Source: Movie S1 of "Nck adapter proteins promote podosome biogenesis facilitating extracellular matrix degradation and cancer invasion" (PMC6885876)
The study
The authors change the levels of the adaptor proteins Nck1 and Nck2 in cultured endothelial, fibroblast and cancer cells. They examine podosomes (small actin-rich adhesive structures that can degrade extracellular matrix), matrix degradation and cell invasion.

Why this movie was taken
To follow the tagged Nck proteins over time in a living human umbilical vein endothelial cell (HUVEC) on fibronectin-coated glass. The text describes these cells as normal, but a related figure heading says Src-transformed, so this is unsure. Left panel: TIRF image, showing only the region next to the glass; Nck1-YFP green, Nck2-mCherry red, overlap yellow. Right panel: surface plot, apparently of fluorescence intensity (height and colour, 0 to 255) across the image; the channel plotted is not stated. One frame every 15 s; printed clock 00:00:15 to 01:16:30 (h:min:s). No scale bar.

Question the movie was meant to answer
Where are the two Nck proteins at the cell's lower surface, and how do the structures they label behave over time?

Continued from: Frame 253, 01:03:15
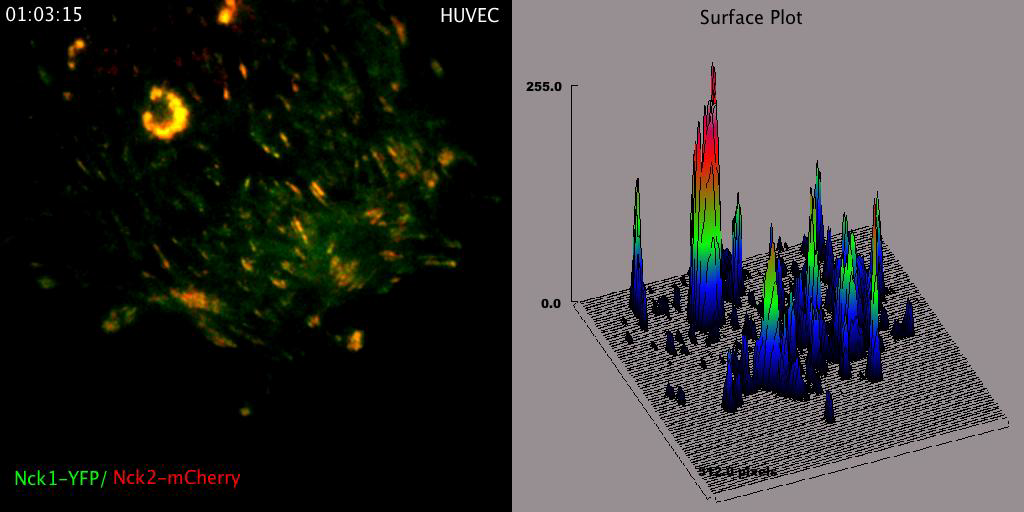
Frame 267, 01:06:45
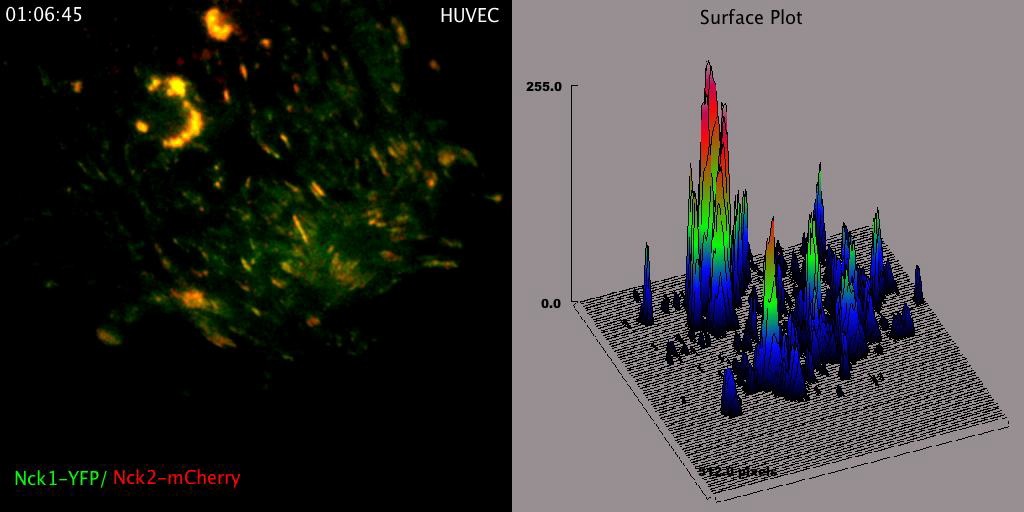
The cell's rosette-like ring keeps expanding, but no longer maintains a continuous rim. From 1:03:15 to 1:06:45 it widens by about 40%, rather more slowly than during its first burst of growth, while its rim thins and its dark centre enlarges, with only weak Nck1 haze inside. The gap spreads as the sector beside it fails, isolating a focus by 1:05:00; the upper clump then brightens and pinches partly away from the thinning inner-facing arc. All pieces contain both adaptors and the peaks stay tall. Total ring Nck rises by roughly a quarter until about 1:04:30, then falls back, so the late thinning reflects net loss in some sectors rather than stretching of a fixed pool.

The surviving clump of the older upper crescent, which had been dwindling, swells again and opens into a small C by 1:06:45. The small C's last arc fades, while a separate focus just beyond it grows until about 1:05:45 and then shrinks. The original tip patch is gone by 1:04:30, its bright neighbour by 1:06:45, while the side-margin patch condenses into a rounded focus. Most elongated adhesions stay anchored.

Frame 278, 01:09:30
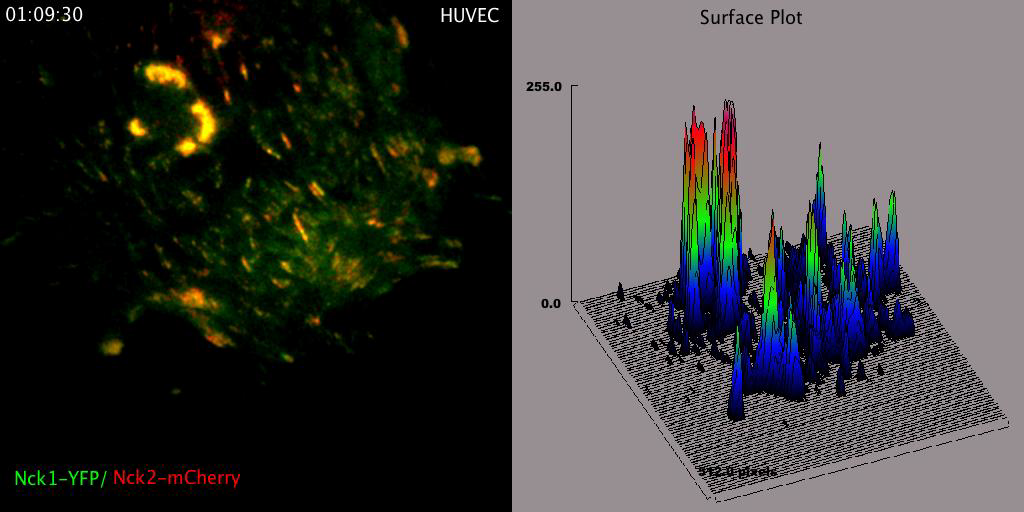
The cell's rosette-like ring has split into separate sectors, yet each keeps moving outward. The thin link between the upper clump and the inner-facing arc is lost by about 1:07:45. The overall outline widens by roughly another quarter by 1:09:30, while the upper clump lengthens into a thick bar, the arc thickens and the isolated focus swells. Nck in the sectors rises by nearly half, so spreading of existing Nck cannot explain the growth. Probably each sector recruits new docking sites and branched actin on its outer side without needing a continuous rim, while the cleared centre fails to rebuild. In Src-transformed fibroblasts, podosome rosettes also enlarge, turn concave and then cleave into daughters (PMC5765046), so fission is a plausible reading.

Elsewhere the older upper crescent's clump widens its C until about 1:07:15, then loses one arm and dwindles from 1:08:15 to weak remnants. The small C's last outlying focus is gone by about 1:07:45. The flank patch extends outward into two lobes, and the rounded side-margin focus shifts outward as its peak rises. Most elongated adhesions stay anchored, so assembly and loss remain site-specific.

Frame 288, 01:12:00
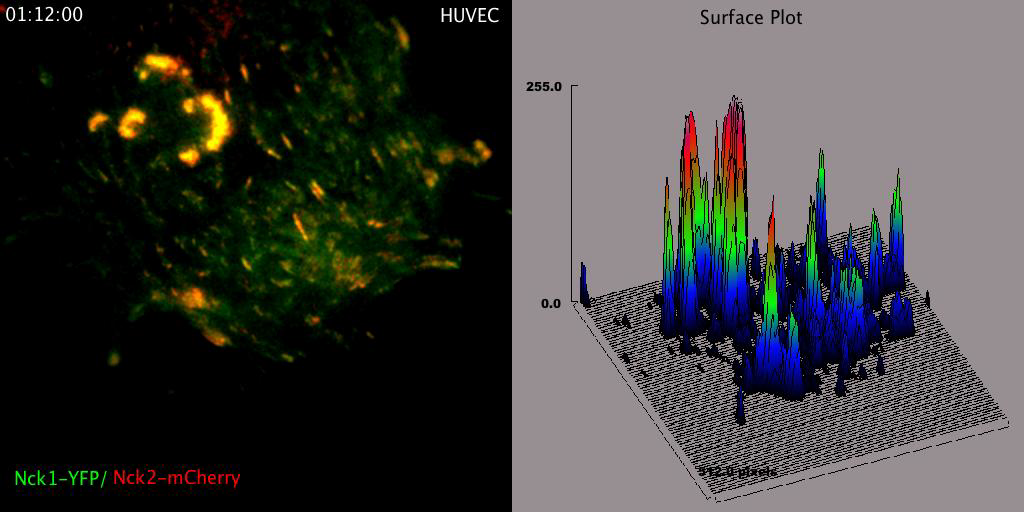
The cell's split ring no longer behaves as one expanding rosette, because its sectors now follow separate fates. The isolated focus becomes notched and opens into a small C of its own by 1:12:00, so a surviving fragment can probably restart the hollowing programme. Just outside it, a faint spot at 1:09:45 grows into a curved two-adaptor patch, perhaps nucleated by signalling that spreads past the old rim.

The inner-facing arc thickens but sheds its lower tip as a clump, while its upper end hooks into the cleared centre. Recruitment is therefore not purely outward, as I proposed. Meanwhile, the upper bar thins, and its fading flank looks slightly Nck2-richer. Some earlier Nck1 loss there is possible, but the flank lies beside long-standing Nck2-rich patches that could contribute.

Elsewhere, the flank patch's outer lobe brightens as it moves outward, and the side-margin focus shrinks and dims. Most elongated adhesions stay anchored.

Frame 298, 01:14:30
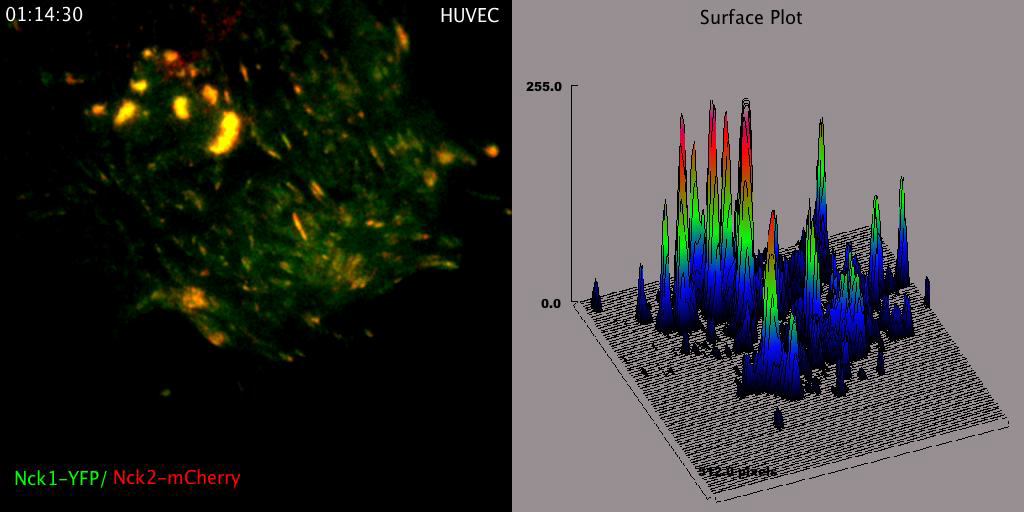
The cell is now breaking its old ring into compact foci, with Nck lost from the links between them while a few sites hold or gain it. The inner-facing arc sheds its upper end by 1:13:45, and the remainder contracts into a dense bar that still edges outward. The hook in the cleared centre separates by 1:12:30 and then grows and brightens, so the centre can recruit both adaptors again, contrary to my earlier view that it fails to rebuild. The small C fills in and loses an arm by 1:14:30, so its restart of hollowing produced no larger ring.

The shed lower tip disappears by about 1:14:00. Like the fading arc end and upper bar, it becomes Nck2-richer as it declines. Perhaps Nck1 leaves these sites sooner; selective YFP bleaching is unlikely, because anchored adhesions have drifted the other way, toward Nck1. Saturation still hides the true ratio in the brightest foci.

The flank's outer lobe keeps moving outward as a compact focus, its link dimming, while most elongated adhesions stay anchored.

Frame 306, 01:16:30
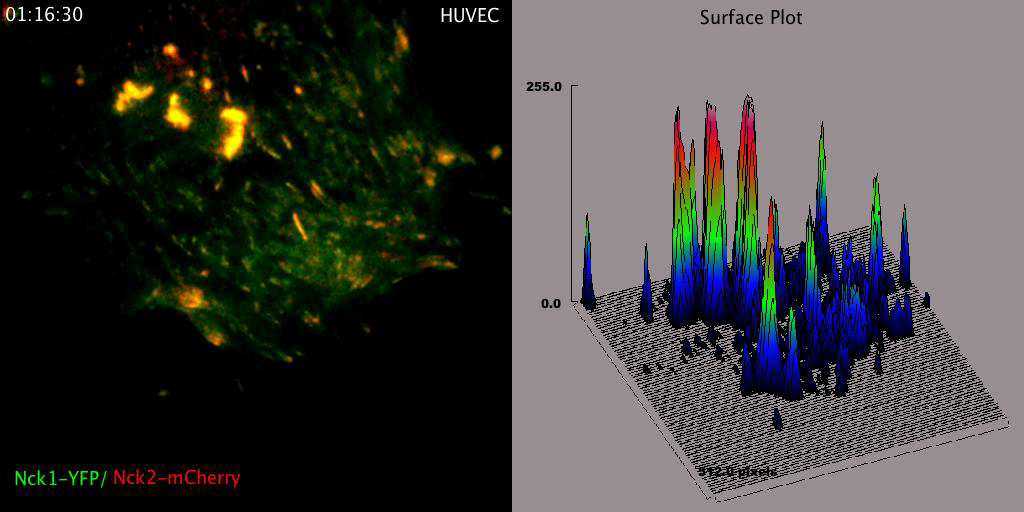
The cell ends the movie rebuilding, not just breaking up, its old ring, which revises my last note. As the outermost focus fades by 1:15:15, two neighbouring foci enlarge and join into one lobed patch by 1:16:15. The focus in the cleared centre also lengthens, and the inner-facing bar widens at its upper end while edging outward. The clump shed above that bar shrinks, so local gain and loss run side by side, probably through uneven renewal of phosphotyrosine docking sites and branched actin. The flank's outer focus dims as it moves outward, while a new spot appears at the field's corner.

Over the whole movie, Nck1 and Nck2 share two kinds of site. Focal-adhesion-like patches stay anchored for many minutes, but are slowly replaced: about half of the starting ones remain after 24 minutes, a fifth after 50, and almost none can be matched by the end. Podosome- or rosette-like assemblies instead repeatedly form, hollow, travel and vanish, usually within minutes. Both adaptors reach the dynamic sites together at this time resolution. Whether these sites have actin cores or degrade matrix cannot be judged here.

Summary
Nck1 and Nck2 are adaptors known to link phosphotyrosines at integrin adhesions to branched-actin regulators. In this cell, both mark two kinds of site on the lower membrane. Elongated, focal-adhesion-like patches stay anchored for many minutes but are slowly replaced: about half of the starting ones remain at 24:15, a fifth at 50:00 and almost none by the end. Podosome- or rosette-like assemblies turn over much faster. The first crescent shifts outward on one flank, contracts and is gone by 8:45. The side-margin cluster is filled at 13:30, C-shaped by 15:15 and shrinking by 16:30. Upper assemblies repeat hollowing, one-sided loss and contraction within about eight to ten minutes (16:15–24:15 and 27:15–37:15); a later one persists for nearly twenty by swelling and hollowing a second time (about 51:30–1:09:30).

After a spell without obvious rings (about 40:15–50:00), hollowing resumes. The clearest ring expands from about 1:00:30, splits by 1:07:45, and breaks into foci that are partly rebuilding at 1:16:30. Probably docking sites and branched actin renew on one side while being lost on the other; neither was imaged directly.

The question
The movie answers this partly. It clearly shows both adaptors together in most anchored patches and in nearly all dynamic assemblies, with varying proportions (00:00:15, 00:13:30, 01:06:45). Nck1 also forms a haze between them. The dynamic sites form, hollow, move and disappear over minutes (13:30–17:45; 1:00:30–1:16:30), and at nearly every new site measured the two adaptors reach half their final level within about one 15 s frame of each other.

Their identity as podosome rosettes is likely but unproven, because this cell carries no actin or matrix-degradation marker. In a companion movie of cells with activated Src, LifeAct-labelled actin forms similar clusters, arcs and an expanding ring that opens and splits, which supports the reading. Relative Nck amounts and departure order are uncertain: Nck2 is saturated in bright sites, and the overall mix drifts toward Nck1, possibly through mCherry bleaching. TIRF cannot exclude membrane lifting, and one cell shows neither how typical this is nor whether Nck is required.

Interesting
First, assemblies repeatedly lose one side before contracting. This could reflect an actin wave with inhibition behind it. I am confident of the pattern, but not the mechanism. Imaging Nck with actin and a phosphotyrosine reporter, then acutely inhibiting Src or Arp2/3, would test it.

Second, ring sectors keep moving outward and gain Nck after separating (1:07:45–1:09:30), and one fragment reopens as a small C by 1:12:00. Sectors may therefore regenerate independently, much as podosome rosettes in Src-transformed fibroblasts enlarge, turn concave and split into daughters (PMC5765046). I am fairly confident of the behaviour, though no fragment grew into a new full ring. Laser-cutting a ring and bleaching individual sectors would test autonomy and separate new recruitment from sliding; inhibiting myosin II would test fission.

Third, many anchored patches look weaker late on, while the ring and its fragments become very bright (compare 00:00:15 with 01:06:45 and 01:16:30). The two could compete for Nck or kinase activity. Confidence is low: the patches lose mainly Nck2, as mCherry bleaching would also produce, and the Nck1 haze rises instead of being depleted. Bleach-corrected measurements across cells, plus photoconvertible Nck to trace transfer, would test this.

